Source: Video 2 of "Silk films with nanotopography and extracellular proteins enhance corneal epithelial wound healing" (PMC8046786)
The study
The authors grow corneal epithelial cells on glass or on silk films that are flat or carry parallel ridges 2000, 1000 or 800 nm wide, with or without a coating of extracellular matrix protein such as collagen I. They compare attachment, growth and closure of scratch wounds.

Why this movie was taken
It most likely belongs to the in vitro scratch assay. Primary rabbit corneal epithelial cells were grown to a confluent layer, and a linear scratch was made with a soft silicone tip, across the ridges on patterned films. The caption gives only the video number, so the surface (flat or patterned), coating and any drug treatment are not known. It is a single grey panel that looks like phase contrast, with no fluorescent marker. The paper's scratch recordings took one image every 20 min for up to 15 h, but this file prints no clock and its interval is unconfirmed. Scale bar 20 µm.

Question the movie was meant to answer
How do the cells and their borders at the edge of a scratch behave over time on this surface?

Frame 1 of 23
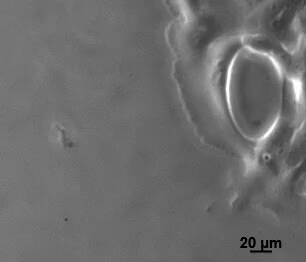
The corneal epithelium is a barrier sheet that repairs scratches mainly by migration. Cells at the margin push out flat, actin-driven lamellipodia, grip the substrate through integrin adhesions, and pull on followers through cadherin junctions. In other epithelia, small gaps enclosed by cells can also close by a contractile actomyosin cable, the "purse string", often together with crawling. The experiment asks how these margins behave on this surface, which is not identified here; no ridges are evident.

At this moment the sheet already has a spreading front. A marginal cell, or a few whose borders I cannot resolve, extends a thin lamella some 30–40 µm wide onto bare substrate, its faint, irregular edge typical of a protruding margin. Thicker cell bodies lie behind it, giving stronger phase contrast.

Just behind this front, cells encircle an oval opening roughly 50 by 85 µm. Its interior matches the bare substrate in tone, so it is probably a gap in the sheet rather than a giant vacuole or fluid blister. The smooth, taut rim, bright because the bordering cells are thick there, suggests tension along the gap, perhaps from an actomyosin cable, though actin is unlabelled. One frame cannot tell whether the gap is closing, stable or widening.

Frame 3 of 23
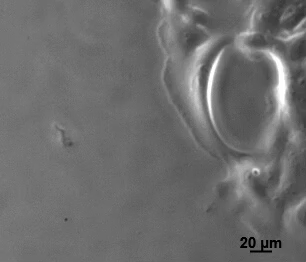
The front cells are drawing their rear toward the wound faster than the gap's far wall follows, so the gap is widening rather than closing. The lamella's free edge advanced roughly 6–10 µm, while the gap rim along the back of the same cell band moved forward about 17 µm. The band became slightly narrower as its body and rear caught up with the protrusion. The opening grew to roughly 63 by 92 µm.

The front-side rim therefore behaves as a retracting rear: probably actomyosin contraction and adhesion release pull it forward, keeping it smooth and concave. This weakens my purse-string suggestion, at least as a closing force, although the rim may still be under tension.

The followers are not passive. The thin strand that walled the middle of the far side is no longer seen, and the thick, haloed cell border behind it has moved up about 13 µm to take its place, so the far rim itself lies only about 5 µm closer to the wound. At the gap's upper end a rounded lobe now projects inward, and a faint, uneven fringe borders the far rim, probably new lamellipodia. Cells at the lower end also shifted woundward, still bridging front and followers.

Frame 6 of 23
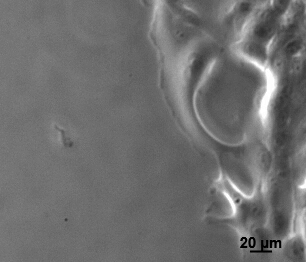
The followers have now caught up, so the gap is moving toward the wound with the sheet and no longer widening. Its front-side rim advanced about another 13 µm, but this time the far rim advanced a similar distance. Cells at its upper rear corner moved in by some 15 µm, and the opening shrank to roughly 60 by 80 µm. The earlier lobe has merged into a straight, kinked margin with a strong halo, which suggests thick cells probably under tension.

The leading lamella advanced less, about 3–8 µm, as the thicker cell body behind it moved up. The front band therefore thinned to about 25 µm, consistent with rear contraction outpacing protrusion.

The lower bridge is being stretched. A narrow strand now joins the front band to the cells below, beside smooth concave margins that probably border new small openings, though very thin cytoplasm could look similar. Migration there appears to be straining cell–cell contacts faster than neighbours fill in.

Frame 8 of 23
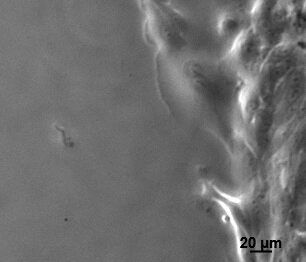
The enclosed gap has been lost, probably because its lower wall gave way while cells covered the rest. The strained strand joining the front band to the cells below is gone, supporting my reading of overloaded contacts. Where the band's lower arm ran, the margin now lies up to about 15 µm farther back, with open substrate in front. Whether the junction tore or the cell released it is not visible.

Followers moved in at the same time: the thick, bright far border advanced about 20 µm and its halo weakened, as expected if those cells flattened. Most of the former opening is now darker than bare substrate, so it is probably covered by spread cytoplasm from followers, the front cell or both. The smooth rim vanished without a shrinking ring being captured, so crawling and release fit better than a purse string.

The leading lamella gained only about 3–5 µm. Below, the freed cell tip reached some 10–15 µm woundward, while a neighbouring prong withdrew.

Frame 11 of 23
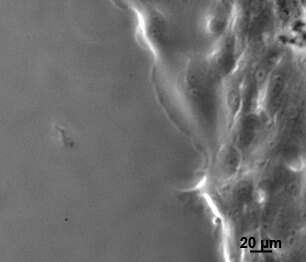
The sheet has healed its own break: cells from both sides have filled the bay left when the bridge failed, making the margin continuous again. There, the edge advanced about 25 µm, while the upper leading lamella gained only 2–3 µm. The fastest movement is therefore now in the lagging part of the front. Cells there probably had free substrate to crawl into and renewed contact with neighbours, although cadherin junctions cannot be seen.

Followers have spread as they moved in. Several now show oval outlines resembling nuclei, and the thick border behind the old gap has lost much of its halo, supporting flattening. Cytoplasm and granules in the former opening strengthen the view that cells cover it.

Below, the margin advanced roughly 9–13 µm but stays thick and straight, suggesting tension. The two concave edges of the prong have merged into one front, from whose corner a thin process reaches about 20 µm woundward, either a new protrusion or a retraction fibre.

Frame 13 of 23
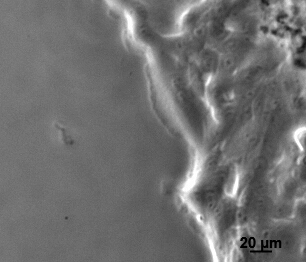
The sheet is now advancing as a connected whole, with the fastest movement in the formerly lagging lower margin. The corner there moved about 19 µm into the wound and the adjoining edge 11–19 µm, while the upper lamella gained roughly 6 µm at its middle and up to 14 µm lower down. Cells well behind the edge moved too: a dark granular clump, probably dead cells or debris riding on them, shifted about 17 µm woundward, so followers are migrating rather than only being stretched.

The corner's body advanced along the line of the thin process, almost to its former tip, and a faint patch now lies ahead. This favours a protrusion over a retraction fibre.

Inside the sheet, short, strongly contrasting borders have appeared, and a smooth area behind the upper front now has a sharp concave rear wall. They may be small gaps, or thick or overlapping cell edges, so contacts are probably still being rearranged under strain.

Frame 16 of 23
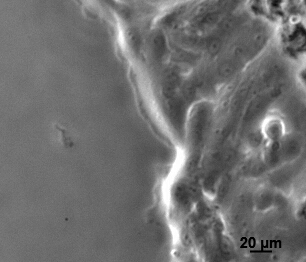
The sheet is still advancing as one unit, and its lagging lower part has now caught up. The lowest visible edge moved roughly 30–35 µm into the wound and the former corner about 15 µm, so the margin there has straightened. The upper lamella gained about 9–12 µm. A thin, ragged fringe now extends ahead of the lower margin's thick, bright ridge, so lamellipodia are probably driving it, with crowded cell bodies piled behind.

Followers moved at least as fast as most of the front: two strongly contrasting borders inside the sheet shifted about 22 µm woundward and lost contrast. The smooth area behind the upper front was largely taken over by textured cytoplasm, which favours temporary gaps or thick edges being smoothed out over lasting tears. A new arched outline behind the front may be a cell lobe sliding past its neighbours or a small gap.

Deeper in, a strongly haloed arch about 25 µm across caps a dark oval body, with more dark oval bodies, perhaps nuclei, beside it. It lies about 22 µm woundward of the earlier hooked border, the same shift as its neighbours, so it is probably that border carried fully into view. It could be a rounded cell or a thick, overlapping cell edge; no division is visible.

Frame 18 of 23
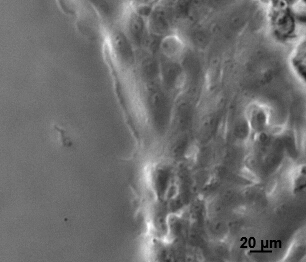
The sheet is closing the last indentation in its margin, and the whole front is now moving quickly. The notch between the upper lamella and the lower front advanced about 30–35 µm, the lower margin roughly 17–28 µm and the upper lamella about 15 µm, so the edge is nearly straight. The thick ridge at the lower front has broadened and lost much of its halo, as expected if piled-up cell bodies are flattening onto new substrate. Short spiky processes project there, probably protrusions, though some could be retraction fibres.

Followers are still rearranging. The arched outline behind the front has faded to a faint curved line about 14 µm farther woundward, so it was probably a cell edge flattening as it was carried along. New angular and ring-like borders lie behind the lower margin, probably overlapping edges or small gaps as cells crowd forward.

Deeper in, the haloed arch has dimmed and moved woundward with its neighbours. The dark oval bodies under and beside it were already there before, so nothing here points to division; gradual flattening of a thick cell or overlap fits better. A separate rounded cell, about 20 µm across, has appeared nearer the upper front.

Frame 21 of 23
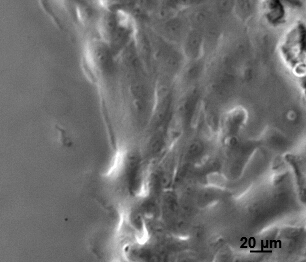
The whole sheet is still migrating into the wound, now led by its lower margin, where the spiky fringe has been replaced by two broad, thin lamellae with a cleft between them. The upper edge advanced about 15–20 µm and the thick lower ridge about 25–27 µm, while the two faint lobes ahead of that ridge gained 30–40 µm and the cleft only about 20 µm. Particles on the bare substrate stayed put, so this is cell movement rather than drift. The separate lobes suggest that neighbouring marginal cells each protrude, probably by actin assembly, and they make retraction fibres a poorer explanation for most of the earlier spikes.

Just behind this edge, a dark oval area moved about 27 µm with the ridge, so front and followers appear mechanically coupled. The angular and ring-like borders beside it became bright wedges, probably thick, overlapping cell edges rather than open gaps.

The deeper haloed arch was carried about 25 µm woundward and shows no sign of daughters. The rounded cell near the upper front is no longer recognisable; it may have respread or been displaced.

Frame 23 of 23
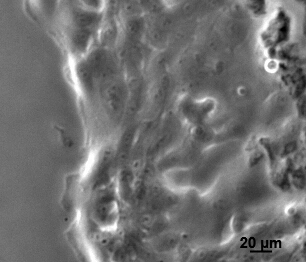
The sheet is still advancing as one unit in this last frame, with cell bodies catching up with the lamellae that led before. The lower front's thick ridge moved about 25–38 µm, while the edges of the two thin lobes gained roughly 20–35 µm and the cleft between them filled in by some 40 µm, so the lower front now has one nearly continuous lamella. It is only about half as deep as before, with a sharper, angular outline. Contraction and forward transport of cell bodies probably outpaced protrusion. The upper margin advanced about 15–25 µm.

Followers kept pace: the deeper haloed structure travelled about 30 µm and its rim became two-lobed. This could be shape change or squeezing between neighbours; no division is visible. Near the front, the bright wedges gave way to a cup-shaped border around a granular dark area, probably a crowded or overlapping cell, though a small gap remains possible.

Overall, this margin broke locally, repaired itself and then advanced together. The opposite margin never comes into view and the substrate ahead is still bare, so closure is not shown; without the surface's identity, the movie cannot show what the substrate contributed.

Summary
A corneal epithelial sheet repairs a scratch by crawling: marginal cells advance over bare substrate while contacts pull followers along. No clock is printed, and the 23 frames hold only ten different images, each repeated up to three times. At the study's 20-min interval, unconfirmed here, ten consecutive images would span 3 h; if they were thinned evenly from a 15-h recording they would be about 100 min apart. The upper margin's gain of roughly 100 µm would then mean about 30 or about 7 µm per hour, so no speed can be given.

In frames 1–3, a spreading front cell band enclosed a probable gap, which widened as the band's rear retracted faster than the far wall moved. By frame 6 followers had caught up, but the lower bridge was stretching. By frame 8 that bridge had failed and cells appeared to cover most of the gap; by frame 11 the margin was continuous again. From frame 13 the sheet advanced together, with the lagging lower part moving fastest, and by frame 18 the edge was nearly straight. By frame 21 the lower front had spread two thin lamellae; by frame 23 the cleft between them had filled and the cell bodies had caught up. Crawling plus rear contraction probably drove this, although actin and adhesions were unlabelled.

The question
The movie answers this partly. It clearly shows a dynamic, self-repairing margin. Border cells first moved unevenly, straining their contacts (frames 1–6), one bridge was lost (frame 8), continuity returned (frame 11), and front and followers then advanced together (frames 13–23). Lamellae, spikes and thick haloed ridges replaced one another along the edge, while internal borders appeared and dissolved. Gap loss fitted crawling and release better than a closing purse string.

It cannot show what the surface contributed: pattern, coating and treatment are unknown and no ridges are evident. The paper's other movie, whose surface is also unknown here, shows a front with a broad lamella ahead of a continuous band of cell bodies and no enclosed gap, so the early break is not a feature of every margin. Two single fields cannot assign that difference to the substrate. Closure was not reached.

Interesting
1. The margin sped up. Averaged along the edge, it advanced about 7 µm per new image up to frame 13 and about 22 µm afterwards; the upper edge alone rose from about 6 to 17 µm, and followers sped up too. The rise was gradual and uneven. Restored continuity might let followers contribute more force, but delayed activation after wounding or unequal spacing of the images could also contribute; in the other movie the advance per image rose by roughly half. Greater movement per image is fairly certain, faster migration less so, and the cause is unknown. In human corneal limbal sheets on flat silk, an E-cadherin antibody cut the migration rate more than twofold [PMC3504005], so contacts can matter. Traction microscopy with E-cadherin blockade and recorded image times, across many fields, would test this.

2. Rear retraction widened the gap before cells covered it. Its smooth rim may carry tension without closing the hole; other epithelia tend to use contractile cables at concave edges and crawling at convex ones [PMC12527913]. I am moderately sure of the mechanics, but not of an actomyosin cable. Live actin and myosin imaging with laser cutting of the rim would test it.

3. Smooth areas with sharp concave borders lie well behind the front in frame 23. They may be new strain-induced gaps, or broad thin cells beneath thicker neighbours. Most carry about twice the fine texture of the early gap or of bare substrate, which favours thin cells. Confidence is low to moderate. Membrane and ZO-1 labelling with confocal sections would distinguish gaps from covered substrate.

